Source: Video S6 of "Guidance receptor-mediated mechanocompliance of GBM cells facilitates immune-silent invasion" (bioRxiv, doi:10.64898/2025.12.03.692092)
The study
The authors delete the guidance receptors Plexin-D1 and Plexin-B2, singly or together, in patient-derived human glioblastoma stem cells (GSCs), and test what these receptors do in cell shape, membrane behaviour, migration through tight spaces and interaction with immune cells.

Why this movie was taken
It is part of the confined-migration assay. SD3 GSCs were seeded in the entry port of a laminin-coated PDMS device with parallel microchannels (12 µm wide, 10 µm high) that have periodic 3 µm constrictions; per the paper, no chemoattractant was added in these assays. Top panel: control cells (Ctrl; the paper's controls carry Cas9 with a guide RNA against GFP). Bottom panel: Plexin-B2/Plexin-D1 double-knockout cells (PB2-PD1 dKO). Live dyes: SPY-actin (red, actin), MemGlow (green, membrane), NucSpot (blue, nuclei). Confocal imaging, one image every 5 min according to the methods; the printed clock runs from 00h00 to 22h54. Scale bar 50 µm.

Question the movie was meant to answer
How do control and double-knockout cells behave in the entry port and in the constricted channels, and do they differ in movement or in cell integrity?

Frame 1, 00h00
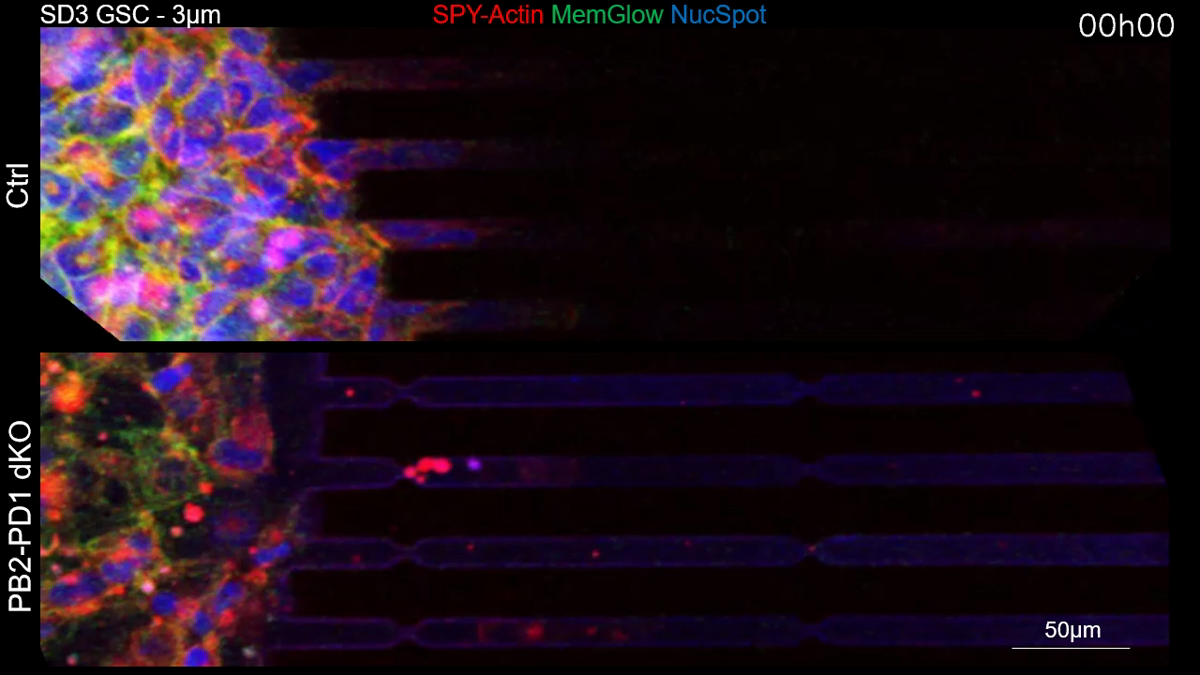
Glioblastoma stem cells invade brain by squeezing through narrow gaps. Actin at the front pushes and anchors to matrix, here laminin, while cortical actin and myosin draw the rear forward, and the stiff nucleus usually limits passage. The 12 µm channels admit a cell with modest elongation, but each 3 µm constriction demands strong deformation of the nucleus, cortex and membrane. Plexins are semaphorin receptors; in earlier work Plexin-B2 tuned adhesion, actomyosin and locomotion in glioblastoma stem cells (PMC7846610). The experiment asks whether cells lacking both B2 and D1 still move and stay intact. Without an added attractant, entry must come from intrinsic motility, crowding or self-made cues.

Control cells already form a packed, cohesive sheet, with MemGlow and SPY-actin outlining continuous borders around large nuclei. At all four mouths, cells have started to enter, with elongated nuclei and actin-containing processes ahead of them.

Double-knockout cells are sparser, separated by gaps and stringy membrane, with round actin-rich bodies among them. Past the first constriction, faint actin outlines in the second and lowest channels are probably poorly stained cells, though no nucleus is clear. A clump of round actin-rich bodies, with a NucSpot-positive one nearby, already lies at the second channel's first gap, apart from the faint outline: probably debris of another cell. Fragility could explain it, but the populations start unequal, so lower density or poorer initial health could also reduce entry.

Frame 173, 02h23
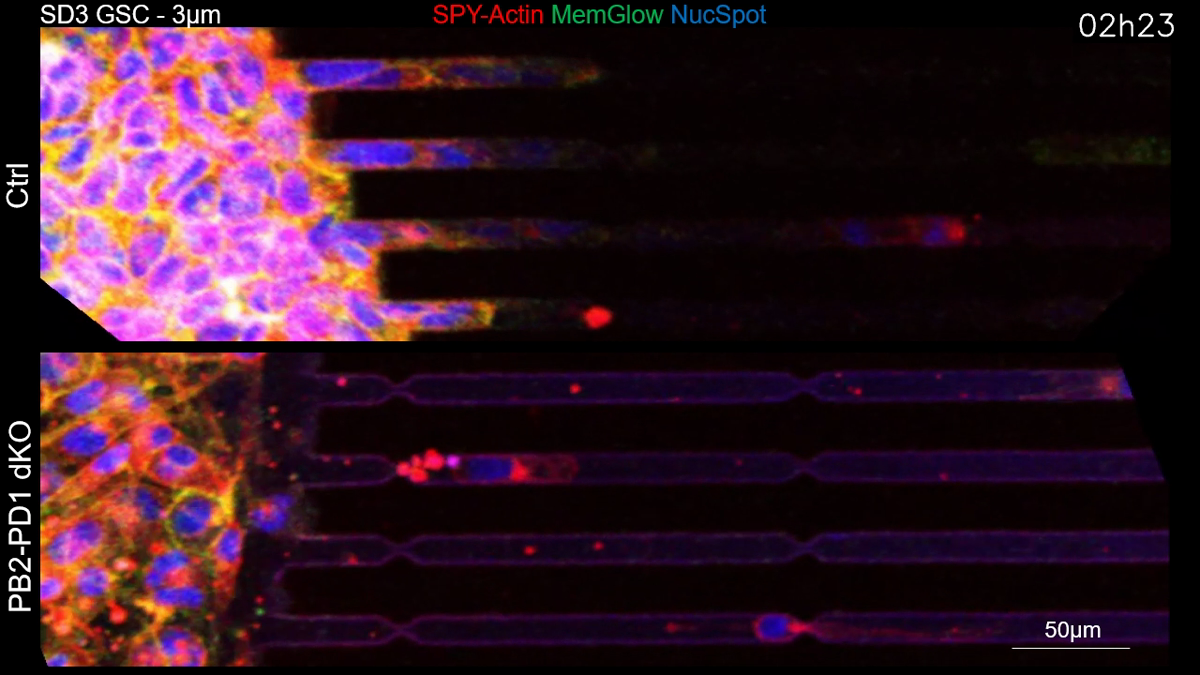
Both genotypes move under confinement, and knockout cells cross a gap early. In the lowest channel a faint double-knockout cell, first recognisable by a compact actin spot, reaches the second constriction at about 00h42, is past it by 00h52 and leaves view around 02h00, its nucleus showing behind the spot. A second cell follows roughly 110 µm, speeding up after the first hour. Its nucleus now sits rounded behind the same gap while actin is concentrated in it and a thin process extends beyond, so the front has entered but the nucleus has yet to deform. Losing both plexins therefore does not abolish passage.

In the second channel another knockout cell, with one nucleus just past the first constriction, barely moves. The clump of round actin-rich bodies lies behind it without joining its smooth outline. Nuclei in the channels brighten gradually, probably as dye reaches them.

Control cells follow one another into the channels in files, still connected to the packed sheet, while dim control nuclei appear far ahead in the third channel. A round actin-rich body also appears at the lowest control channel's first gap, so such bodies are not unique to knockouts. In the port, knockout cells fill some gaps but remain looser. No cell visibly ruptures in a channel.

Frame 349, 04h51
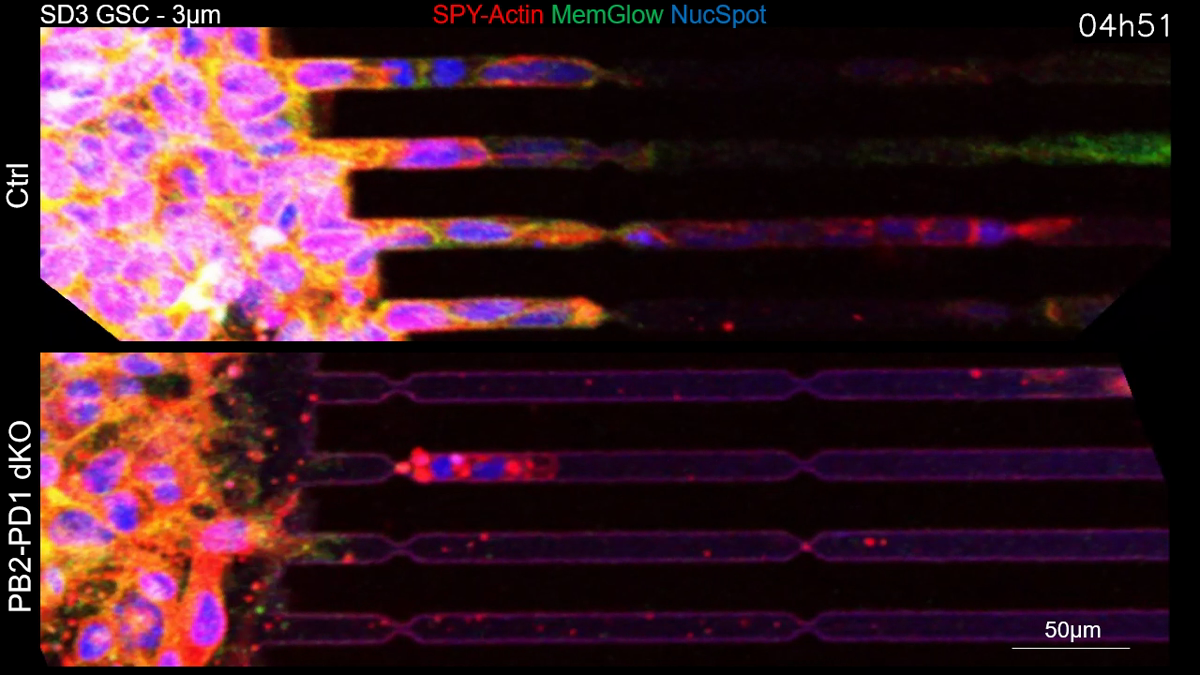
Loss of both plexins prevents neither nuclear squeezing nor mitosis in a channel. The double-knockout cell at the second constriction pinches its nucleus into an hourglass by 02h47 and has it through by about 02h57, with actin gathered ahead of and behind it; the rear clears by 03h08 and the cell leaves view by about 04h25. Rear contraction probably helps push the nucleus. No rupture is visible.

The knockout cell past the first constriction segregates its chromosomes. Its chromatin narrows to a band by about 02h37, holds this metaphase plate until 03h13, and splits into two by 03h18, so metaphase lasts roughly 40 min. Actin accumulates between the two masses from 03h28, but no furrow visibly closes. By 04h51 two nuclei lie in one outline, which has moved back against the round bodies, so cytokinesis may have failed or remain incomplete.

Control cells divide too: behind the leaders in the top channel, a chromatin plate splits in two by 04h36. Control files advance. In the third channel, a chain of nuclei reaches the second constriction, with an actin-rich front beyond it; elsewhere, leaders pause at the first constriction.

Knockout cells spread and fill gaps in the port, but near the mouths they extend and withdraw, leaving membrane fragments without sustained entry.

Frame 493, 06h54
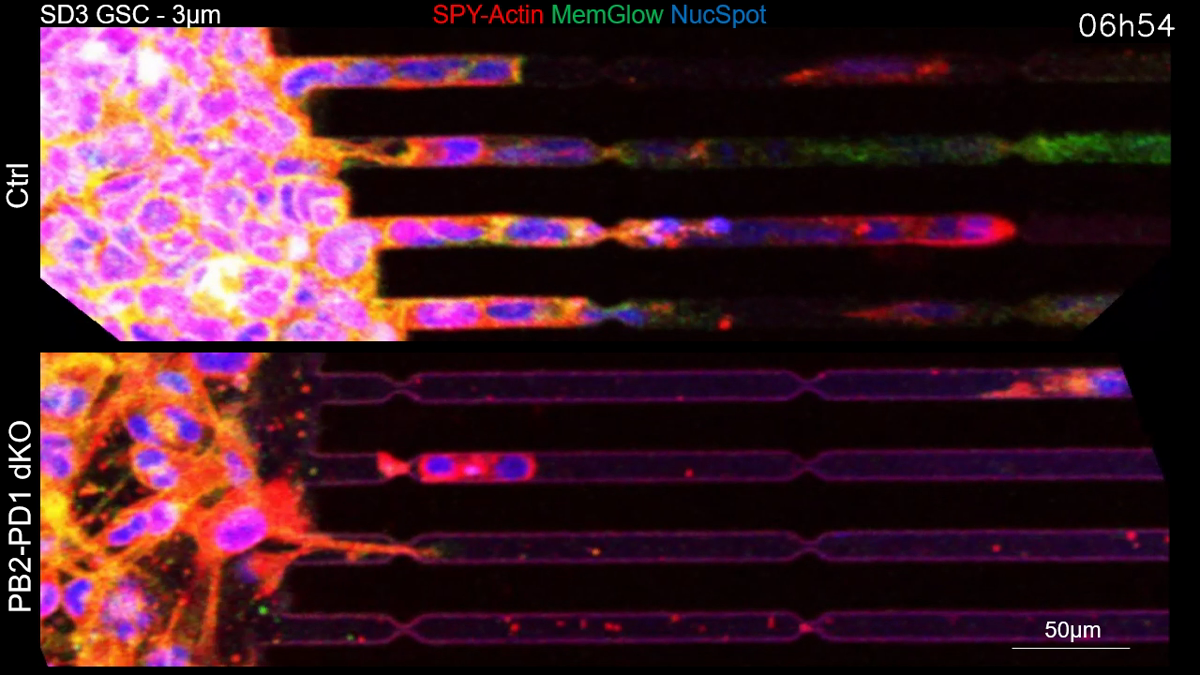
The double-knockout cells now enter by sending slender processes far ahead of the nucleus. One grows from cells at the port edge into the third channel by 05h52, reaches the first constriction by about 06h13 and is through it by 06h54, while the nearby nuclei stay in the port. So leading-edge extension works without B2 and D1, and moving the cell body is the slower step. Behind it, knockout cells stretch into spindles and gaps reopen, suggesting weak cohesion.

The knockout cell in the second channel presses back on the round actin-rich bodies, which end up on the port side of the constriction by about 05h42. The NucSpot-positive body does not go with them: from 04h56 it moves past the nuclei within the cell's outline and then travels with the cell, so the cell has probably engulfed it. The two nuclei slide side by side around 05h06–05h32 with no visible partition, then separate under one smooth actin cortex. That favours a binucleate cell over two closely packed daughters.

Control files are not steadily advancing. The top file retreats from the first constriction, and the third-channel leader extends through the second, then withdraws to a blunt, actin-rich front. In the lowest channel, a nucleus is squeezing through the first constriction.

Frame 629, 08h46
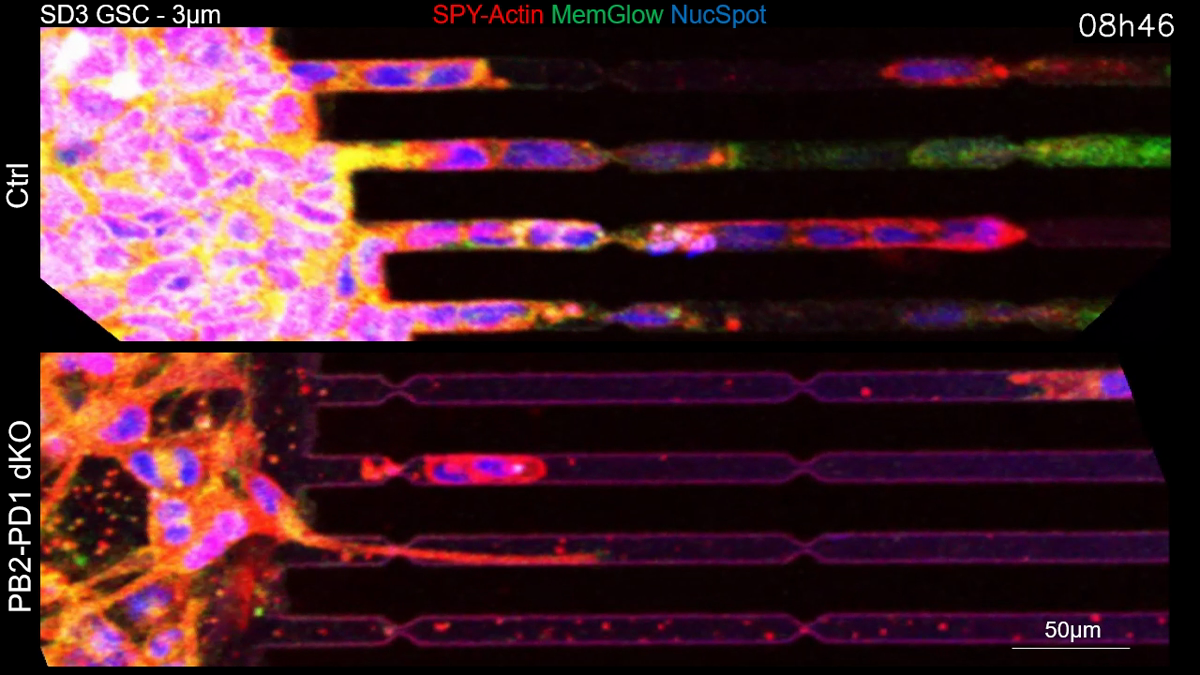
The double-knockout cells uncouple leading-edge growth from cell-body transport. The process in the third channel lengthens by roughly 70 µm, well past the first constriction, while no nucleus enters behind it. Its owner is probably not the large spread cell at the mouth: that cell turns away by 08h10, leaving a spindle cell whose nucleus aligns with the base of the process. Protrusion and adhesion to laminin therefore work, but traction has yet to pull the nucleus in.

In the second channel, the two nuclei draw together within one cortex, again favouring a binucleate cell, and the apparently engulfed body still travels inside it. A clear space now separates its rear from the actin-rich debris on the port side of the gap, so the cell is not visibly tethered there and its slow progress needs another explanation. In the port, a widening gap exposes actin- and membrane-positive particles, probably left by retracting or dying cells.

Control passage continues unevenly. The lowest-channel nucleus stays stretched across the first constriction until about 08h10, then clears it, and a separate cell in the top channel reaches the second. The third-channel leader still probes that gap without passing. Behind it, bright, lobed nuclear material suggests that control cells can also be damaged or die.

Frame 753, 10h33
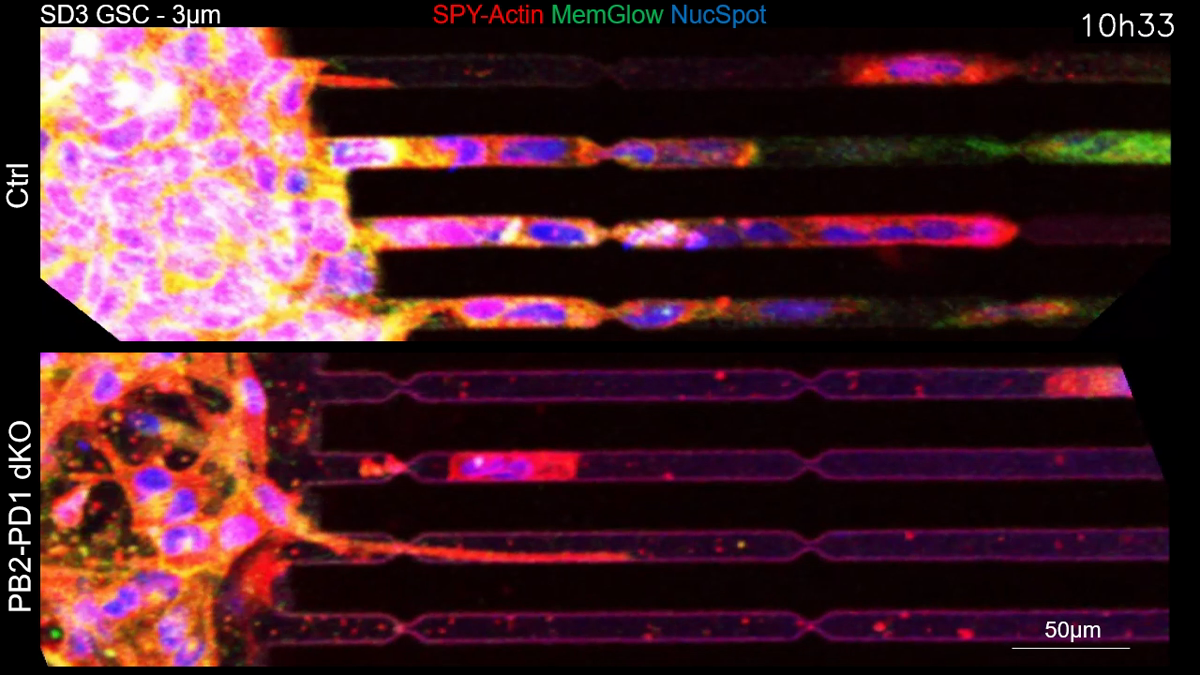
Control cells can reverse as a linked group. The top-channel file withdraws about 70 µm into the port by about 10h13, and only a thin actin process re-enters by 10h33. Adhesion to the packed sheet probably pulls these followers back when their front loses grip. Reversal also affects a control cell in the lowest channel, whose nucleus backs about 60 µm from the second constriction, and the third-channel leader extends and withdraws again. In the second channel, by contrast, a dimly stained control cell brings its nucleus through the second constriction, and its tail slips through by about 10h18. Controls outside the long files can thus pass where file leaders stall.

The two-nucleus knockout cell is mobile: it advances roughly 35 µm by 09h58, then returns most of the way, still carrying the bright body it appeared to engulf. The actin-rich debris stays behind at the first constriction with no visible tether, so it does not follow the cell. The nuclei separate and rejoin within one outline.

The long knockout process persists but still draws no nucleus inside. In the port, knockout cells stretch around new gaps, and a teardrop-shaped body appears among particles, probably a rounded, dying cell or large fragment.

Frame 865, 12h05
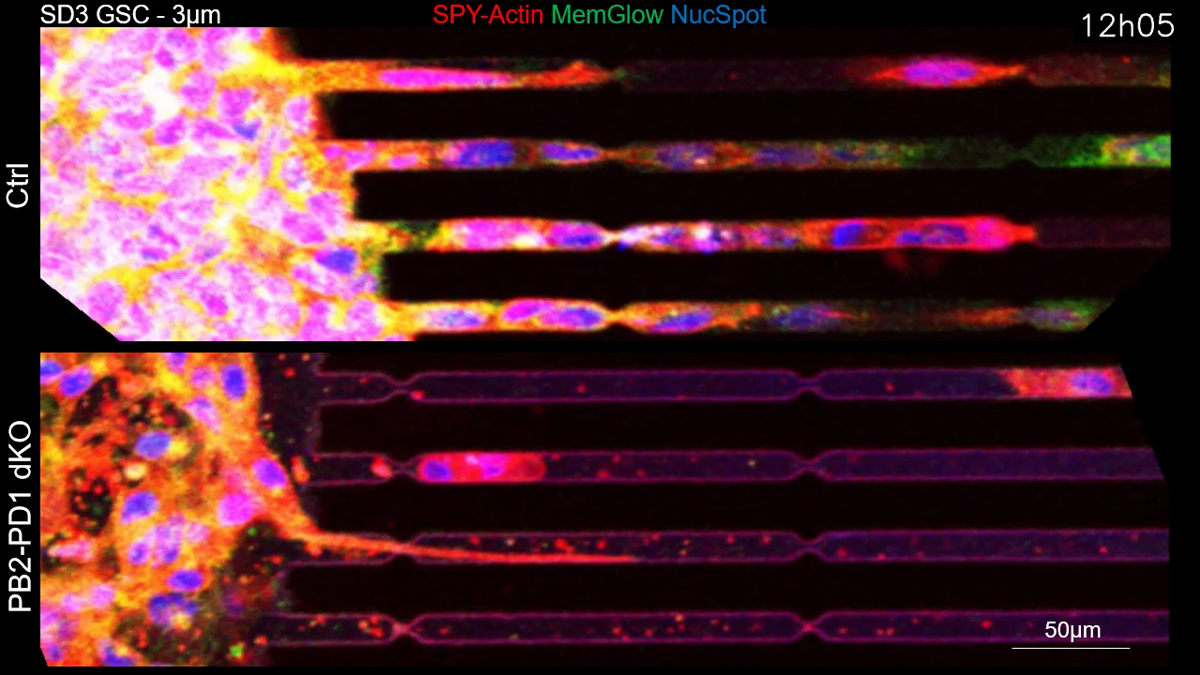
The control cells treat retreat as temporary. In the top channel the actin process first shrinks back to the mouth, then from about 11h08 a cell drives in again, carrying a greatly elongated nucleus behind its front. Its tip reaches the first constriction by 12h05, roughly 100 µm in an hour. Smooth channel resistance is therefore not what stops control cells; the gaps probably are, since the cell ahead still waits at the second. The third-channel leader again extends through that gap and pulls back, its nucleus pressed close behind, while its file thins to a dim, membrane-rich link with the sheet. In the second channel the nuclei beyond the first constriction move deeper.

The double-knockout cells show persistence without progress. The long process keeps its length while nearby nuclei stay in the port. The two-nucleus cell drifts back about 15 µm, intact. The debris on the other side of the constriction breaks into two pieces, one reaching the mouth by 11h58, which shows how such bodies can move independently of any attached cell. A nucleated knockout cell edges portward from the far end of the top channel. In the port, spreading cells partly close gaps over particles, but the margin withdraws from the lowest mouth.

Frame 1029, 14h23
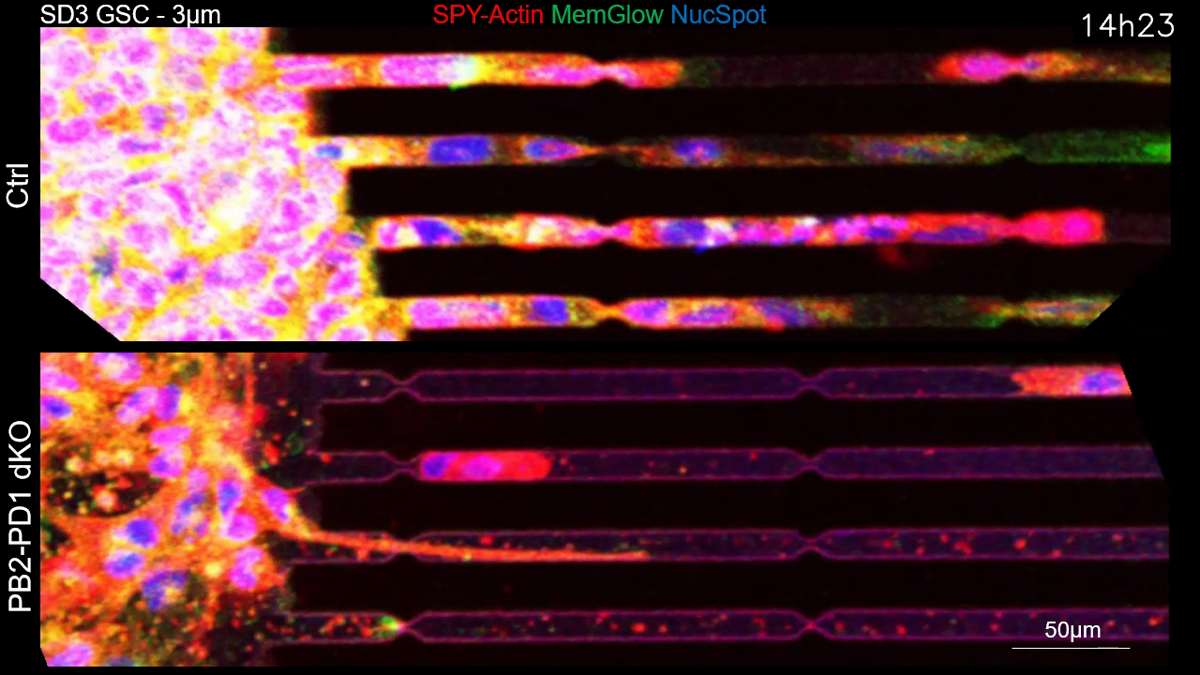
Control cells convert probing into passage. In the third channel the leader that kept withdrawing now carries its nucleus through: chromatin noses into the second constriction at about 13h11 and lies beyond it by 13h26, within a blunt, actin-rich front roughly 35 µm past the gap. The advance begins while the file's link to the sheet is stretched to a thread, so release from rearward pull may have helped; new cells then refill the entrance. In the top channel the entering cell's tip pushes through the first constriction by 12h31, but its nucleus wedges into the gap only by 14h23, with another cell close behind, while the cell ahead begins feeding its nucleus into the second. In the lowest channel a control nucleus behind the first gap turns compact and intense by about 14h01, probably entering mitosis.

The double-knockout cells hold position. The long process shortens by about 10–20 µm, then regrows to its earlier length, and a nucleus settles in line with its base, strengthening the spindle-cell owner. The two-nucleus cell stays intact and nearly stationary; the debris behind it has moved out to the port by about 12h35, while small actin-positive particles become more frequent just ahead of its front. Particles, some membrane-rich, collect at the lowest channel's first gap, and port gaps persist.

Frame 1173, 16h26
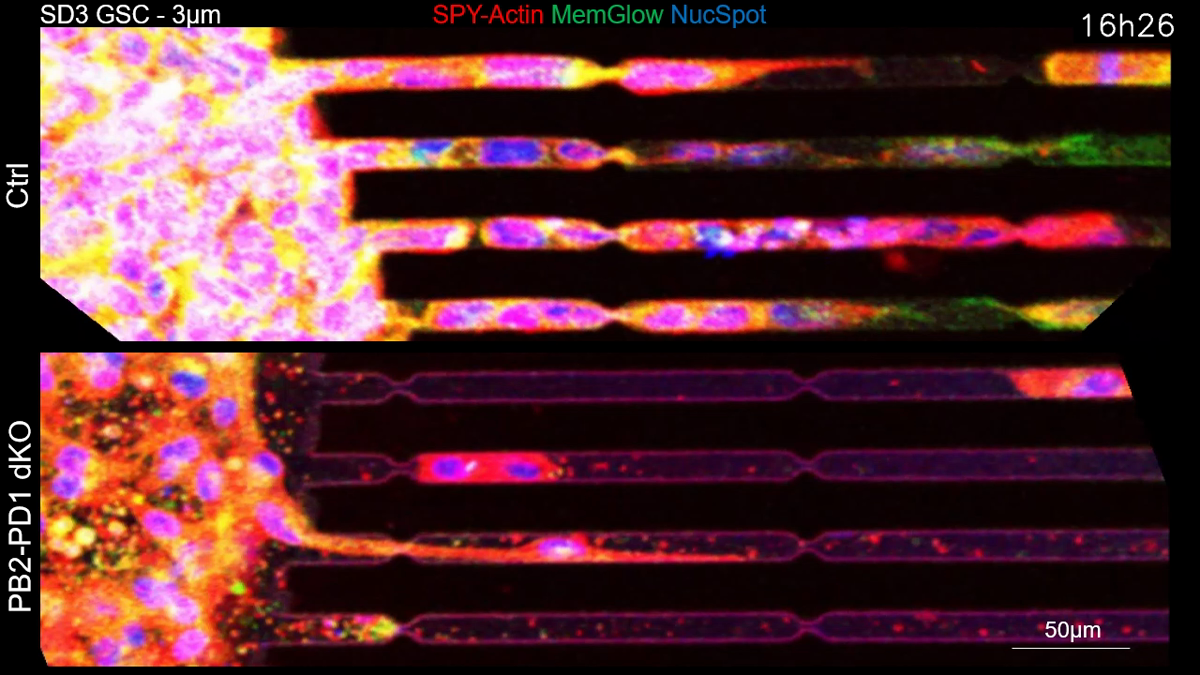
The double-knockout cells finally couple front to nucleus, so the long process marked delayed entry rather than failed traction. The spindle cell's nucleus slips into the third channel by 14h44, creeps to the first constriction by 15h45, then passes within about ten minutes: it is about 40 µm past by 16h06 and nearly 70 µm past by 16h26. Slow approach then release again points to the gap as the main resistance. The tip gains some 45 µm; a long rear still runs back to the mouth, where another spindle cell has taken the base position. The two-nucleus cell stays put and intact, its nuclei now well separated, with particles clustered ahead of its front.

Control cells pass and also divide under confinement. In the top channel one nucleus clears the first constriction, and the cell ahead brings its nucleus through the second by about 14h52; its chromatin condenses around 15h54 and forms a narrow band by 16h14, probably metaphase. In the lowest channel the compact nucleus separates into two by 15h02. A second-channel cell holds a plate from about 15h02 to 15h38, splits it by 15h43 and respreads with two nuclei. Beyond the third-channel gap the leader starts moving away by 16h14, and a second nucleus pushes into the gap behind it.

